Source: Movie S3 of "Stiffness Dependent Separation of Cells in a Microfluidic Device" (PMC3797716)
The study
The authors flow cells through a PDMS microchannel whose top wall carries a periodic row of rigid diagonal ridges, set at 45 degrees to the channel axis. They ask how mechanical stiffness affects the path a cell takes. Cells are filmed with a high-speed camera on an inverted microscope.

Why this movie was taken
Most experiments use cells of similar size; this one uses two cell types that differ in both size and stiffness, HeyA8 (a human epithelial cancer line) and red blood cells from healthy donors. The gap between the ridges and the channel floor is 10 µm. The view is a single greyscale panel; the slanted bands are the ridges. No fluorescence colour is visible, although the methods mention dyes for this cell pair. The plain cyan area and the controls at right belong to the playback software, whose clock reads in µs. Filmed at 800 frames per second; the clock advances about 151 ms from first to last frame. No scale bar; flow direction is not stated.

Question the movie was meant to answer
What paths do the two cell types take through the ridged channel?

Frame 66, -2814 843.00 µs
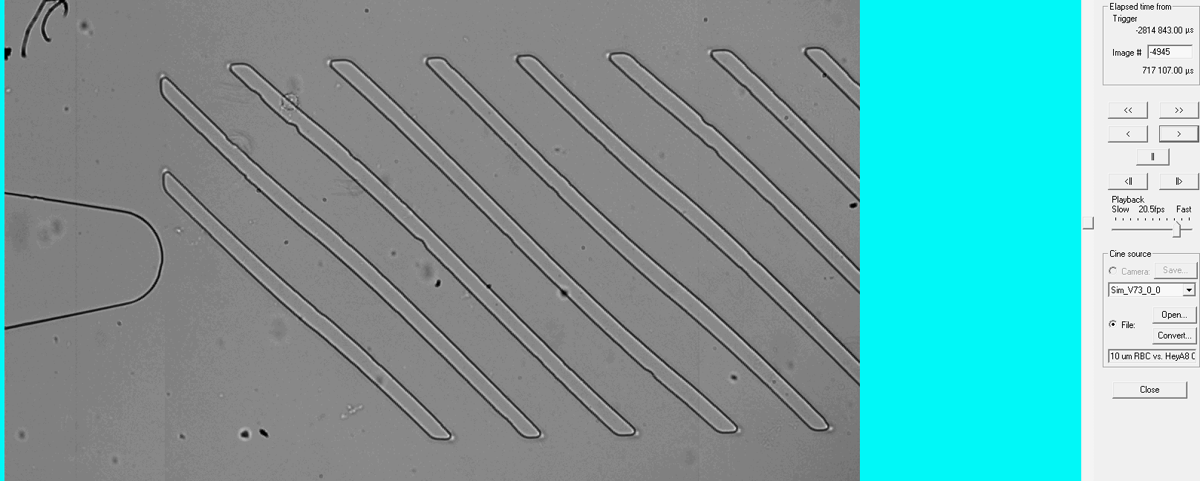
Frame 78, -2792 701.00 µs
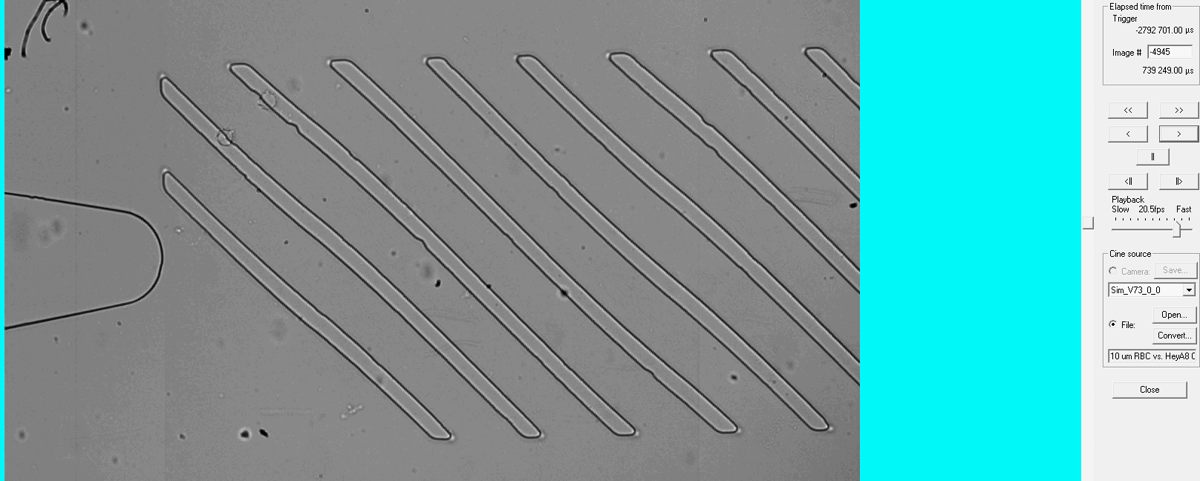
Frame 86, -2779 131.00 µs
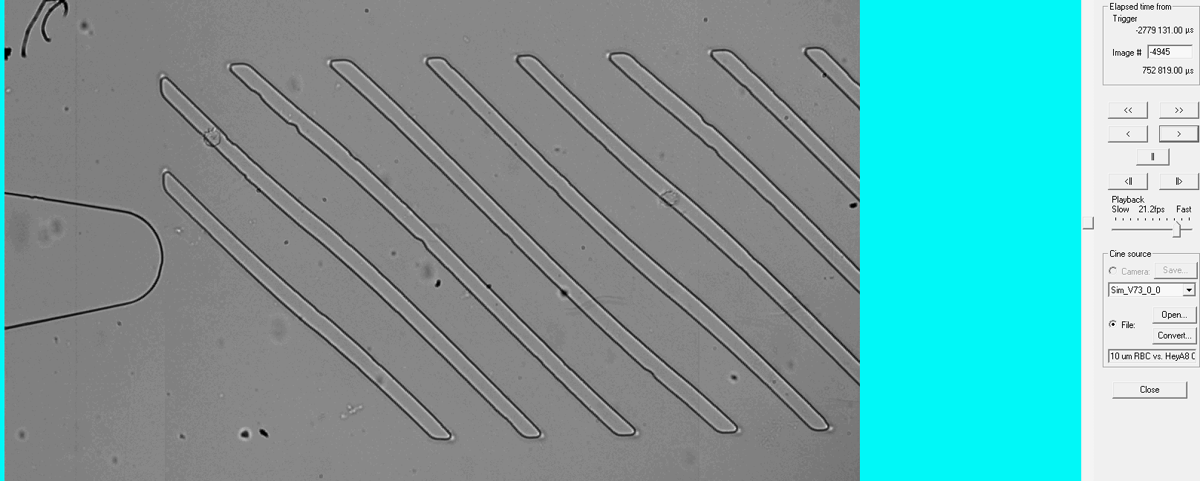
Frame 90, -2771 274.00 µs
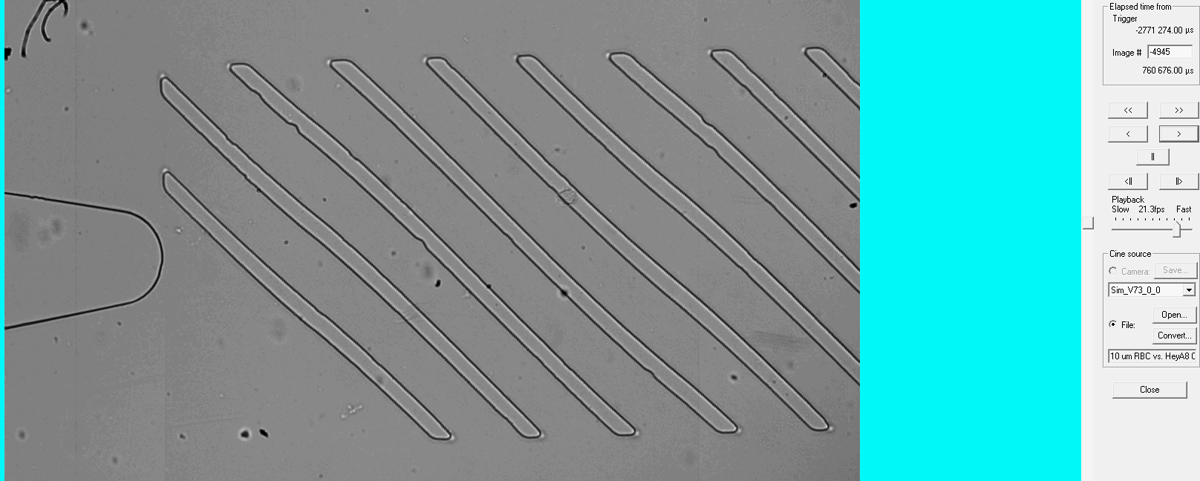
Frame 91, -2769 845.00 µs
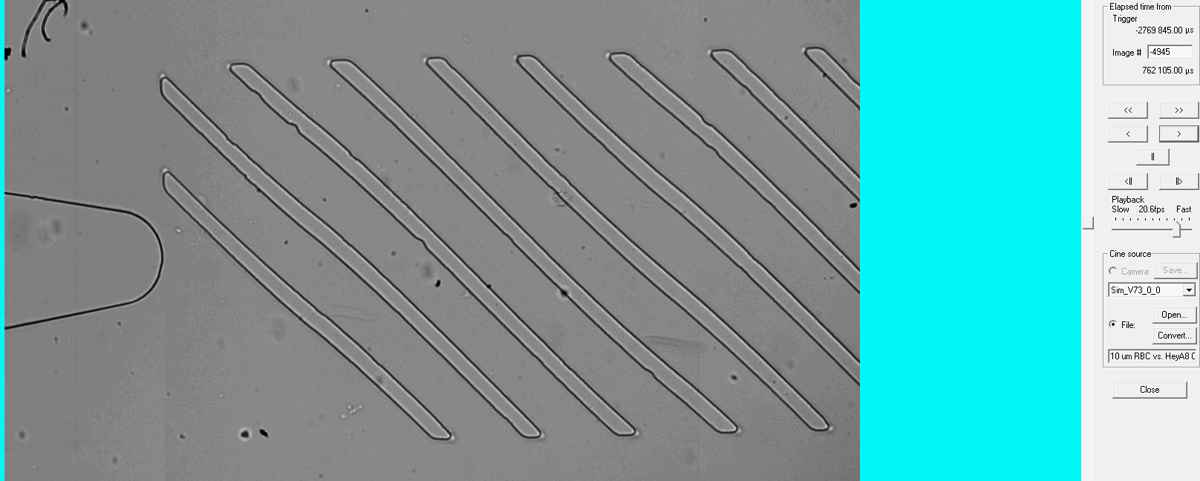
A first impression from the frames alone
Long slides along a ridge edge appear only at the last two ridges. Seen: two large round cells (probably HeyA8) slide about one and a half diameters almost parallel to the upstream edge of their final ridge, and the pale cell slides about a diameter or more along the last ridge. On earlier ridges the followed cells mostly creep across nearly axially, with small or reversed lateral shifts. The fourth cell gains almost no net lateral distance until its final ridge. Known: elastic push-back at entry should act at every ridge of equal gap. Inference: outlet choice may be decided mostly at the end of the array, where ridge tips step inward and flow parts around the divider, rather than by equal deflection at each ridge. Few cells were followed, and they had also moved closer to the ridge tips.

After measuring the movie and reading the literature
Cells slide farther along the last sorting ridges
In this cell-sorting channel, both large cells that met the last full ridge in mid-length slid farther sideways there than at any earlier ridge, but they already lay on the upper side of the outlet divider, so the slides probably did not choose their outlet.

The movie shows cells moving right to left under diagonal ridges toward a divider that splits two outlets. The first reader proposed that long slides along a ridge edge occur only at the last two ridges, and that the array end may decide the outlet.

Three tests that the causal claim needs cannot be run here: a flow map in the upper half near the end, a measurement of gap height, and a film with the divider moved.

I tracked six cells over 28 cell-ridge encounters. At most ridges a cell touches the upstream edge, shifts up a few pixels, then glides back over the crest. In 20 encounters at r3-r7 the shift has a median of 2.5 px and a maximum of 14; net shift lies between -11 and +4. At the last full ridge or the shortened one, 3 of 4 encounters show a long kept slide: S 38 px, R 17, a pale cell 34. Paths lie at 33-42 degrees, near the ridge angle, and the raw frames show them. Both large cells that met r1 in mid-length made their largest shift there (p=1/36, post hoc).

'Only' is too strong. R slid as far at r5, arriving against cell P, though it later lost that gain. At r2 only 1 of 4 cells moved much, mostly creeping along a kinked section. The reader's own grouping gives p=0.26.

An end effect of the flow is the best explanation, at about one in two. Streaks in the lower half are level or rise toward the outlet in 8 of 8 cases upstream, and fall in 5 of 6 near the end, so the flow seems to turn within the last gaps. An opposite, upward turn in the upper half is inferred. R and S rise more in the last two gaps, but Q and P do not. Tip nearness alone fails because Q passes closest to the tips with almost no slide. Neighbouring cells may help in some slides.

The outlet claim does not follow. All three large sliders were above the divider's upper face beforehand, the pale cell was above the nose centre, and Q left at the top without sliding. Displacement is unequal between ridges for R and S, but no slide is shown to change an outlet.

The source paper reports ridge-parallel motion and mean displacement per ridge; its simulation is periodic and so has no array end. Fig. 1B shows the end without cells. I found no end effect in passages of five related papers or a post-array paper. The other movies stop short of the end. This is a modest device effect in three cells of one movie.

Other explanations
1. Neighbouring cells block the gap or divert flow (0.2). For: R at r5 slid while P sat just ahead; S at r1 followed R (63, then 43 px apart); P at r2 followed Q (31 px). The source paper says delayed cells block later ones. Against: R at r1 had no cell ahead on that ridge once Q passed; R at r2, r4 and r6 shared a ridge with P and rose only 0-2 px.
2. Nearness to the ridge tip alone (0.1). For: R and S touch r1 closer to its tip than earlier ridges. Against: Q ran closest to tips (58-85 px) at r2-r5 and rose 0-3 px.
3. Locally smaller gap, kink or mould variation at the end (0.1). For: P's r2 creep lies on a visibly kinked section; S dwells 21 frames on r1. Against: R dwelt 22 frames on r5 and P 15 on r3 and r5; Q crossed r2 near the kink without sliding. Gap height not measurable here.
4. Chance and cell-to-cell variation in stiffness (0.1). For: six cells, post hoc grouping, p not below 0.01 in any test. Against: R and S act as their own controls over five earlier ridges each.
5. Tracking artefact: rejected; the slides are visible in raw frames and there is no drift.

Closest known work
Nearest: PMC3797716 (source, opened): same ridge-parallel deflection and per-ridge averages; its model is a repeating array. Left as new: a larger, kept shift at the last ridges, in 2 large cells and 1 pale cell.
PMC5802930 (opened, matched passages): tracks cells in a ridged channel; stiff cells drift up; speed per ridge rises slightly, not significantly, with ridge number. Speed, not lateral shift at the outlet end.
PMC5435733 (opened, matched passages): path divergence ceases after many ridges as cells lose effective compliance; opposite in sign to a larger last-ridge shift.
PMC7332299 (opened, matched passages): stiff cells deflect along ridges; shape recovery between ridges matters. No end effect found.
PMC5727182 (opened, matched passages): lateral shift per ridge depends on particle height in the ridge-made vortex. No end effect found.
PMC12621959 (opened, matched passages): ridge vortices set lateral focus. Not last-ridge motion.
PMC11506467 (opened, matched passages): boundary gaps of a post array disturb streamlines and sorting. Same general idea, different device, at side walls.

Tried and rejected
Drift and frozen frames: no drift, frames 1-9 excluded. Automatic ring diameter: too noisy (11-15 px median), unused. 'Last two full ridges' grouping: p=0.26. Tip distance alone: contradicted by Q. Neighbour on the same ridge: mixed. Gap rise pooled over cells: late 14 against early 7.5 px, p=0.028, but driven by 2 of 4 large cells, R and S. Other movies as controls: no array end in view, small rises only. My first by-eye view of the streaks, no special turn near the end, was replaced by the measured slopes. The listed clock values step in multiples of about 714 µs, nearer 1400 than 800 fps (inference), so speeds were not used. Not possible here: bead flow map, gap height, moved divider, many cells.

